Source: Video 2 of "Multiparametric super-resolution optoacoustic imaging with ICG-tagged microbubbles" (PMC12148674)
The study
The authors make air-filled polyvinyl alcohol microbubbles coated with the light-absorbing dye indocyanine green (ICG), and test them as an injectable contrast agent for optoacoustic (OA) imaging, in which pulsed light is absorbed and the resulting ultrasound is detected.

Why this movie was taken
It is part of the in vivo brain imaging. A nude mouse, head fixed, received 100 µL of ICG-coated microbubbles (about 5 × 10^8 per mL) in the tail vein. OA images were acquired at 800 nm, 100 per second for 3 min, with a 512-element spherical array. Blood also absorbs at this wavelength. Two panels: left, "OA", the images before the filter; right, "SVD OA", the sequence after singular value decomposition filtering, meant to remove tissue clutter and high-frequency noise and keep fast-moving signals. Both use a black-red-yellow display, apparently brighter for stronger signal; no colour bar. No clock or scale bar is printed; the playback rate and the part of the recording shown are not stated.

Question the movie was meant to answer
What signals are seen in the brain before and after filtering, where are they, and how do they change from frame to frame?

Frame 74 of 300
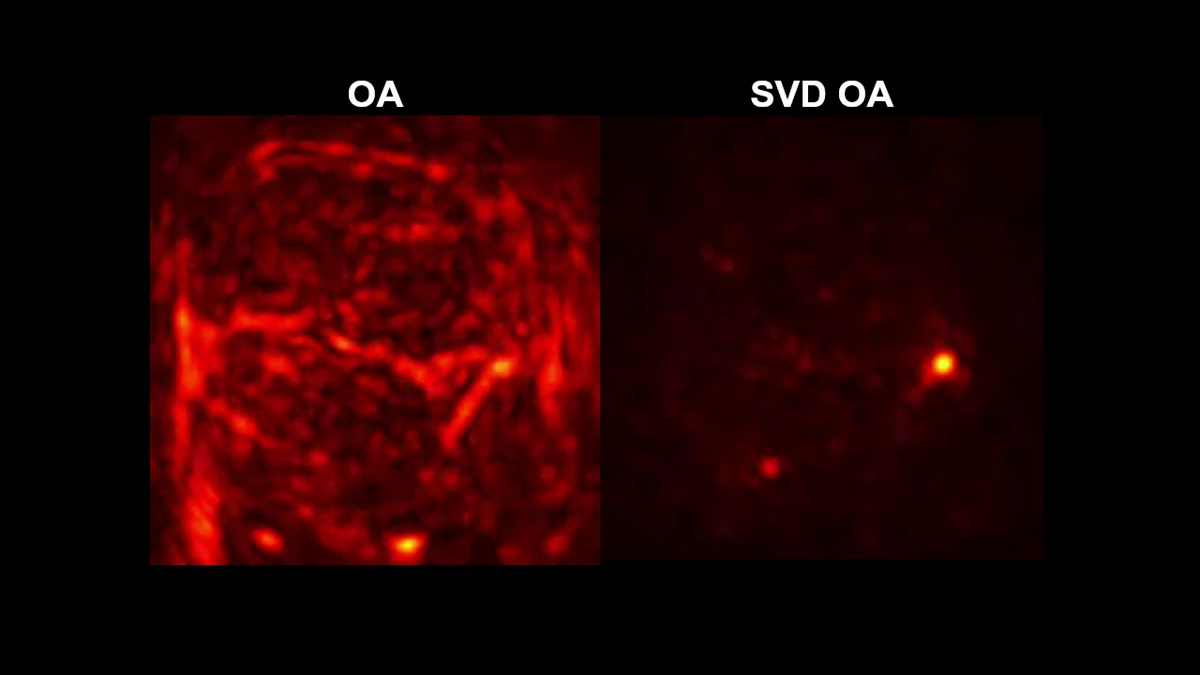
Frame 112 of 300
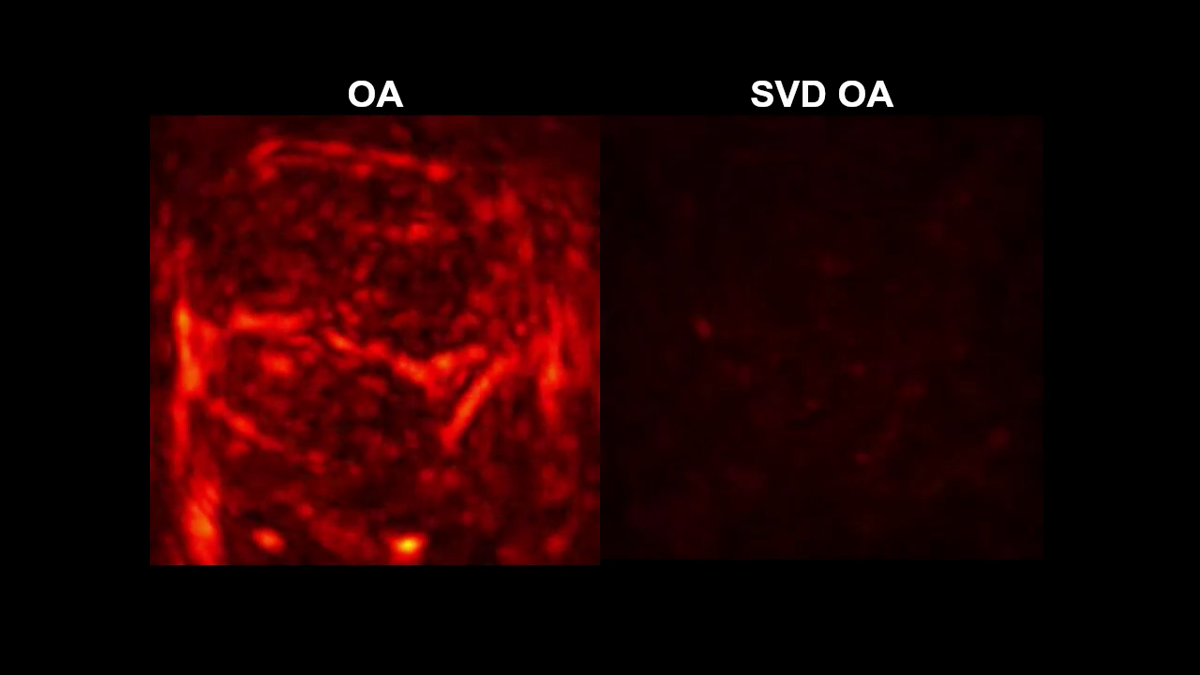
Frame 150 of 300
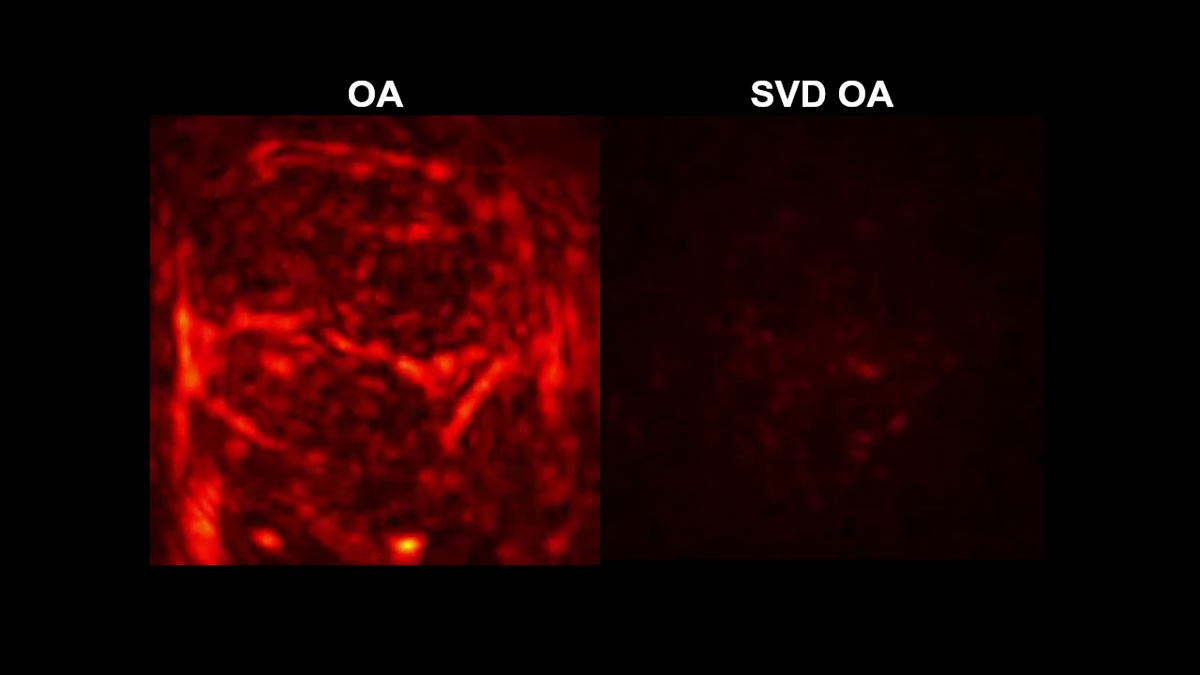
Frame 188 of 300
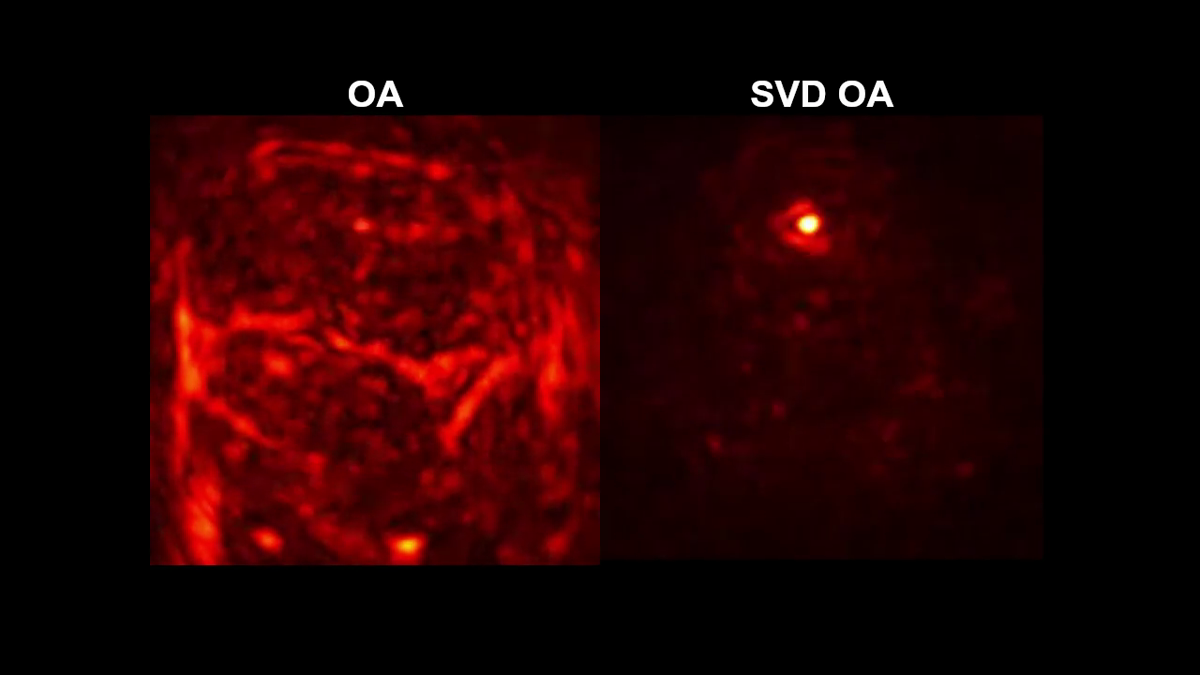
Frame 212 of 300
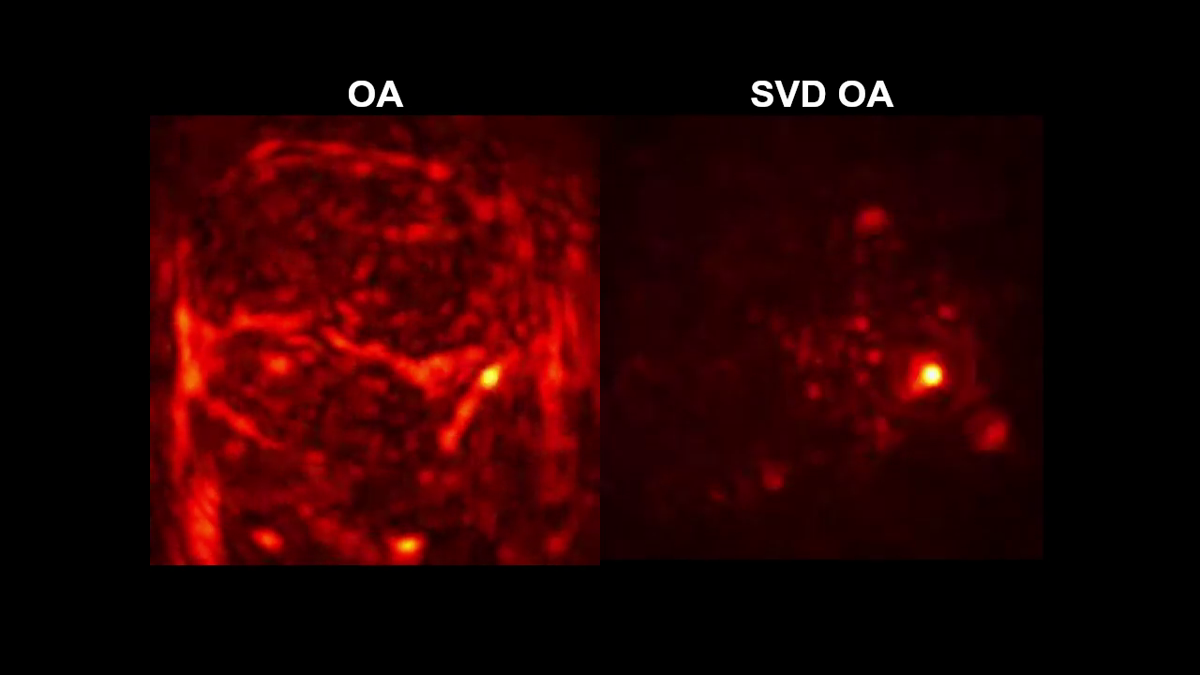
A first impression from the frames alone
Repeated absorbers trace a perfused path that the blood image does not resolve. Frames: after descending the branch, separate absorbers occupy nearly the same places past its end (77, 216 and 270 close to one another; 146, 214, 257 and 300 farther out). Before filtering, no continuous vessel is visible there. Noise would not be expected to reuse one narrow corridor in the right order. Inference: particle localisation reveals a continuing vessel that is too thin, too deep or wrongly oriented for haemoglobin contrast.

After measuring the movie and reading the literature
Tracked bubbles trace a hidden brain vessel's continuation
In one mouse brain, dye-coated bubbles run on past the point where a vessel fades from the ordinary light-and-sound image, along an unseen forked continuation that the paper's own bubble-built maps already show.

Two limits come first. No pre-injection images exist, so the refutation "equally present before injection" cannot be tested, and all counts come from one short projected clip of one mouse.

Within it, bubbles run down an oblique cortical vessel and continue where that vessel disappears from the unfiltered image. Of 14 episodes of a bright bubble on the branch, 12 are followed within three frames by a spot beyond its end; shifting the timing gives at most 7. One bubble can be followed across the end in frames 74-79, and others in 224-226, 268-272 and 283-286. The positions named by the first reader agree. Forward next-frame links exceed every shuffle at four thresholds, while backward links stay at chance.

My first corridor test used a path drawn from the spots it tested. The fair version takes positions from one part of the movie and predicts the other: 14 frames match each way, mostly falling off within 20-60 pixels, although one direction also scores 10-11 at a shift of 100-120 pixels, probably another vessel. Not every spot is explained: of 15 tail episodes, 9 have an upstream bubble within 85 pixels in the previous frame, 3 need a longer step, and 3 are unassigned.

The unfiltered average of 160 bubble-free frames shows the branch as a ridge and no comparable line beyond it, while temporal fluctuation is slightly raised there. So bubbles reveal perfusion that steady contrast in this movie misses.

The cause is untested. Small calibre fits the thinner tail in the localisation map; tilt into depth and weaker light off centre (the authors' own point) also fit. A faint bluish streak in Fig. 5c may be the same vessel, so invisibility to haemoglobin imaging should not be generalised.

The finding is already in the paper. Fig. 5d is the full accumulation the reader asked for; Fig. 5e shows the tail dividing into left, straight and right twigs, matching the exits seen here; the graphical abstract and Video 3 show it too. The text says structures not resolvable in the OA image are visible by localisation. Earlier work gave the principle in phantoms and mouse brain. Video 3 appears to use the same recording and is no independent repeat. The Fig. S6 image could not be opened.

A possible conflict between step size and the tracker's limit is better explained by skipped movie frames, given Fig. 5e's slower colours.

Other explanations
1. Noise. For: many weak SVD peaks, 3 of 15 tail episodes unassigned. Against: 12 of 14 branch episodes followed (time-shift maximum 7), forward links above all shuffles at four thresholds, split-half prediction. About 1%.

2. SVD or reconstruction ghosts of a bright bubble upstream. For: halos and bars near many spots; the raised unfiltered SD is small (14 against 8-9). Against: tail spots persist with nothing bright upstream (77-79, 285) and advance frame by frame. About 2% for the corridor; may explain some weak peaks.

3. Flicker of the static bright spot (OA 257,435). For: it is near. Against: about 20-25 px off the path and the spots move. About 1%.

4. A separate vessel overlapping in projection. For: 2-D view. Against: runs cross from branch to tail (74-79, 268-272); Video 3 shows them joined at several angles. About 1-3%.

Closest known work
PMC12148674 (source, opened): apparently the same vessel, plotted. Nearest.

PMC10275987 (opened in passages): microdroplet LOT in mouse brain shows vessels standard OA cannot resolve, for resolution and limited-view reasons; different particle and animals.

PMC6060052 (opened in passages): localisation restores structures hidden by limited view; phantom only.

PMC13087747 (opened in passages): compares LOT and ultrasound localisation in mouse brain; the passages read do not treat a single hidden branch.

PMC6445830 (search listing only): dyed-droplet super-resolution in vivo.

Left as new: nothing of substance; only frame-by-frame details of this clip.

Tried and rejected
Noise (frame shuffles, time shifts, split-half). My first sideways-shift test was circular and is replaced by split-half. Duplicate frames. Panel misregistration. Hidden ridge in the bubble-free average (none). Static-spot flicker (off path). Fig. S6 image (unavailable). Mapping Fig. 5d through the yellow box of 5c did not line up, so vessel landmarks were used. First load ran out of memory.

